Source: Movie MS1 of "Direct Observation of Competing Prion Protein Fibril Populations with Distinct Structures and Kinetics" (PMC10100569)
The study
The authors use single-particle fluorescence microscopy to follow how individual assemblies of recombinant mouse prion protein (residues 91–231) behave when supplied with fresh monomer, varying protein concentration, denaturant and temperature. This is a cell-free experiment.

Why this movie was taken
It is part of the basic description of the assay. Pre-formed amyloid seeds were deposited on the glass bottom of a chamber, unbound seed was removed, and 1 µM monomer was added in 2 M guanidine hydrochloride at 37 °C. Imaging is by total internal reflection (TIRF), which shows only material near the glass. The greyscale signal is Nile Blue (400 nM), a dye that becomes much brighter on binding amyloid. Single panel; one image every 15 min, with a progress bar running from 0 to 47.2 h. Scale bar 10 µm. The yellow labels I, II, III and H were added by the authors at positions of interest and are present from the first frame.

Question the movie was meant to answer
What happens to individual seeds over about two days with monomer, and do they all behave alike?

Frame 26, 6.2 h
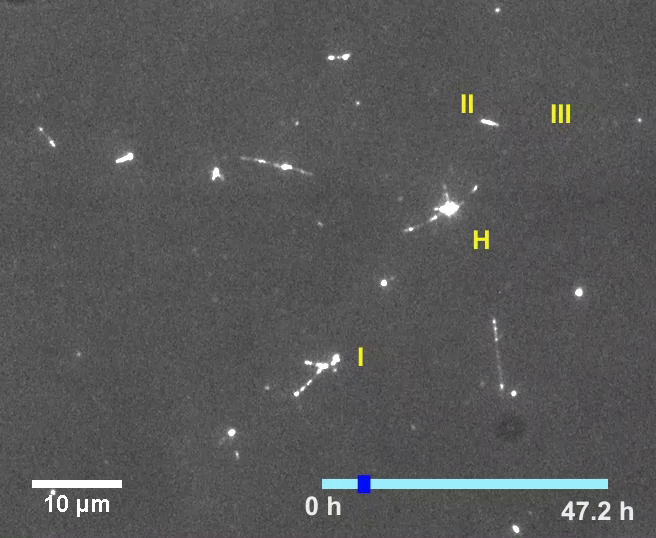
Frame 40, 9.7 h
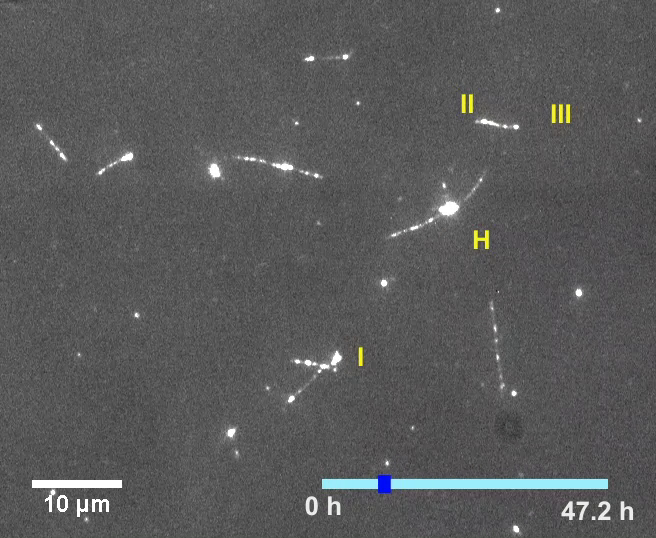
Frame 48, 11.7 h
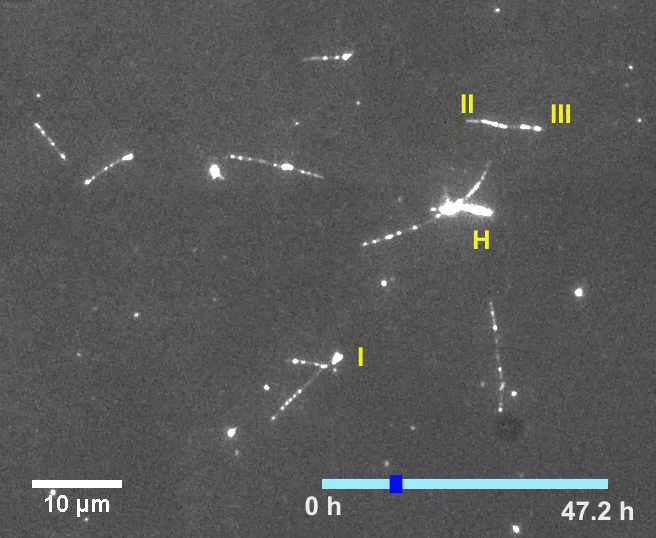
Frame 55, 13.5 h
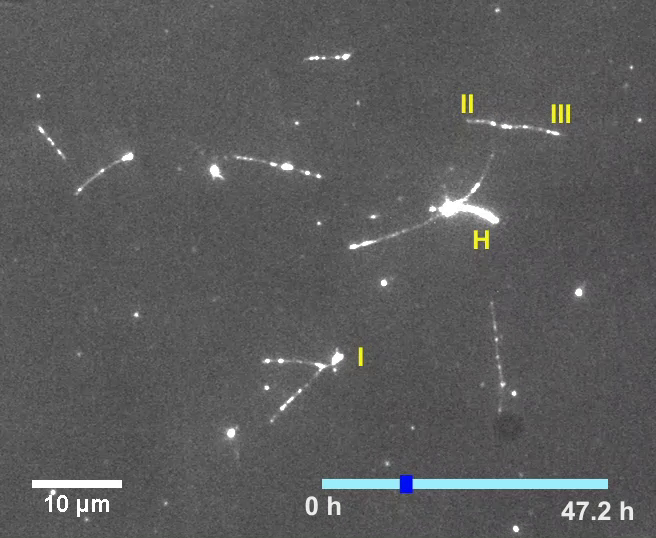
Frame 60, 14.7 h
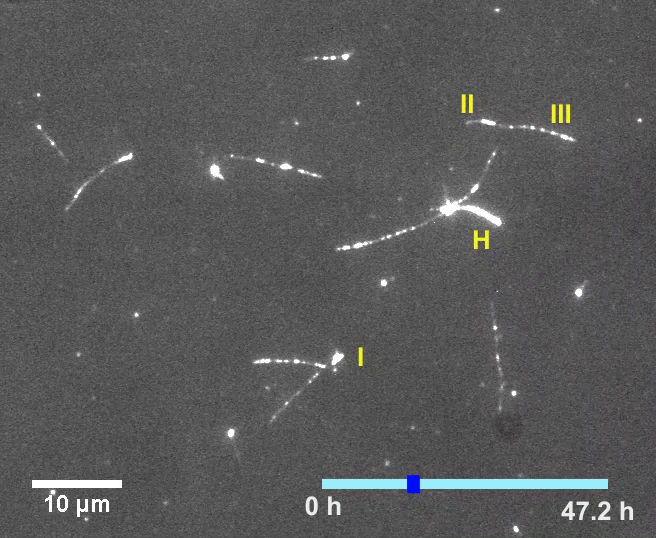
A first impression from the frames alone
Ends stall for hours, then restart near their earlier speed. Frames: the II-III fibril stays near 2 µm until about 8.5-9.2 h, grows quickly, rests from about 16 to 26 h, restarts, rests again, and restarts near 37 h. Neighbouring ends grow during these rests. Inference: each end switches between active and inactive states, with final length set mainly by time spent active. Misfolded caps, slow end rearrangement or surface obstruction could all do this. Stop-and-go growth is known for other amyloids, but repeated rests approaching 10 h with recovery deserve quantification.

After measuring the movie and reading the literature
Prion fibril ends pause for hours, then restart
In these films 9 of 21 tracked prion-protein fibril ends stood still for 8 to 22 hours and then grew again at a broadly similar speed, which the source paper already reports using this very fibril.

What could not be tested comes first: no movie here labels the tip, changes the surface or changes the concentrations, so the cause of the pauses is untested.

The pauses themselves are real. I built kymographs along 11 fibril ends in this movie and 10 in the companion movie and fitted tip position with a method that tolerates the dye's flicker. The III-side end of II-III grows from about 7 to 15 h, stands still to 25 h, grows to 28 h, rests to 36.5 h, grows for two hours and stops. It moves 0.1-0.2 µm in each rest, while other ends advance microns during the first. Drift is below half a pixel, and tips resume from where they stopped, so hidden growth is unlikely.

Long rests with recovery occur in 9 of 21 ends: 12 pauses of at least 8 h, the longest nearly 22 h. Speed afterwards is a median 0.94 of the speed before, but 4 of 14 ratios differ by more than 30%, including one of the two for II-III. Some ends never recover in the film. Pause-free speed varies less between ends than the fraction of time spent growing, so the inference that active time largely sets length is fair for these mostly fast ends.

None of this is new. The source's Fig 1 uses this field and its fibril 'a' is II-III, with the plateau plotted and then removed. Fig 1E shows a rest of about 18 h with recovery, Fig 2A shows many more, and Figs 5 and S4 measure stalling. The text reports mostly constant speed within a fibril, proposes misbound PrP at the tip and argues against the glass as the dominant cause. Glucagon fibrils show the same stop-go kinetics.

One loose end remains. Twelve of 24 restarts after 8 h fall between 21 and 27.5 h, from stalls that began at very different times. The two movies share background fluctuations, so they come from one session, and fewer ends grow when that background is high. But the clustering is not significant against a restart rate that simply declines (p 0.08-0.13), and the cross-movie correlation holds in only one half of each recording. It is a lead for pooling all fields of a run with a logged chamber temperature, not a finding.

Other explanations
1. Surface obstruction (about 15% as main cause). Against: in the source, stall percentage depends on monomer concentration, though the authors do not exclude a contribution. For: UL's last stop lies where it reaches fibril L. No second surface to test.
2. A shared run-wide change (temperature, solution or optics) modulating arrest and escape (about 25% that it contributes). For: clustered restarts and a background correlation. Against: not significant with a declining restart rate, and inconsistent between halves. Chamber temperature not available.
3. Imaging artefact such as flicker, defocus or a hidden dim tip (about 3%). Against: small drift, no catch-up jump, other ends advance at the same time.
4. Monomer depletion or ageing: fits the fall of growing fraction from about 0.6 to below 0.1 and may explain final stalls; does not explain recovery of single ends.

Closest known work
PMC10100569 (source, opened): same movie, fibril, phenomenon, explanation and near-constant pause-free rate. Left over: pause-length figures and the timing of restarts between ends.
PMC4355668 (opened, passages read): glucagon stop-go with exponential stop and go durations, concentration-dependent growth probability and a blocking-species model. Same two-state kinetics; different protein; no shared timing in the passages read.
PMC12912973 (search abstract only, not opened): discontinuous rodlet elongation by high-speed AFM.
PMC3991587 (search abstract only, not opened): bulk mouse PrP fibril elongation against temperature and guanidine; abstract does not mention pauses.

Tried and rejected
Drift as the cause of the restart cluster: dust motion in the registered movies (a stage-drift proxy) shows no shared event at 21-27 h; a jump at 36-38 h in MS1 is absent from MS2. Automated pixel-onset histogram: MS1 dips at 20-22 h then recovers, but bright aggregates dominate MS2, so it is not used. First scan test (p=0) used a constant hazard and overstates significance; circular shifts (p about 0.001-0.002) ignore the decline; the declining-hazard null gives p 0.08-0.13. MS2 growth against MS1 background at 1 and 2 h lag is beaten or matched by 5.5% and 11% of shifts. Static spots do not follow background consistently (r 0.47 and 0.00). The source was opened alongside the first kymographs, so the later measurements were not blind to it.

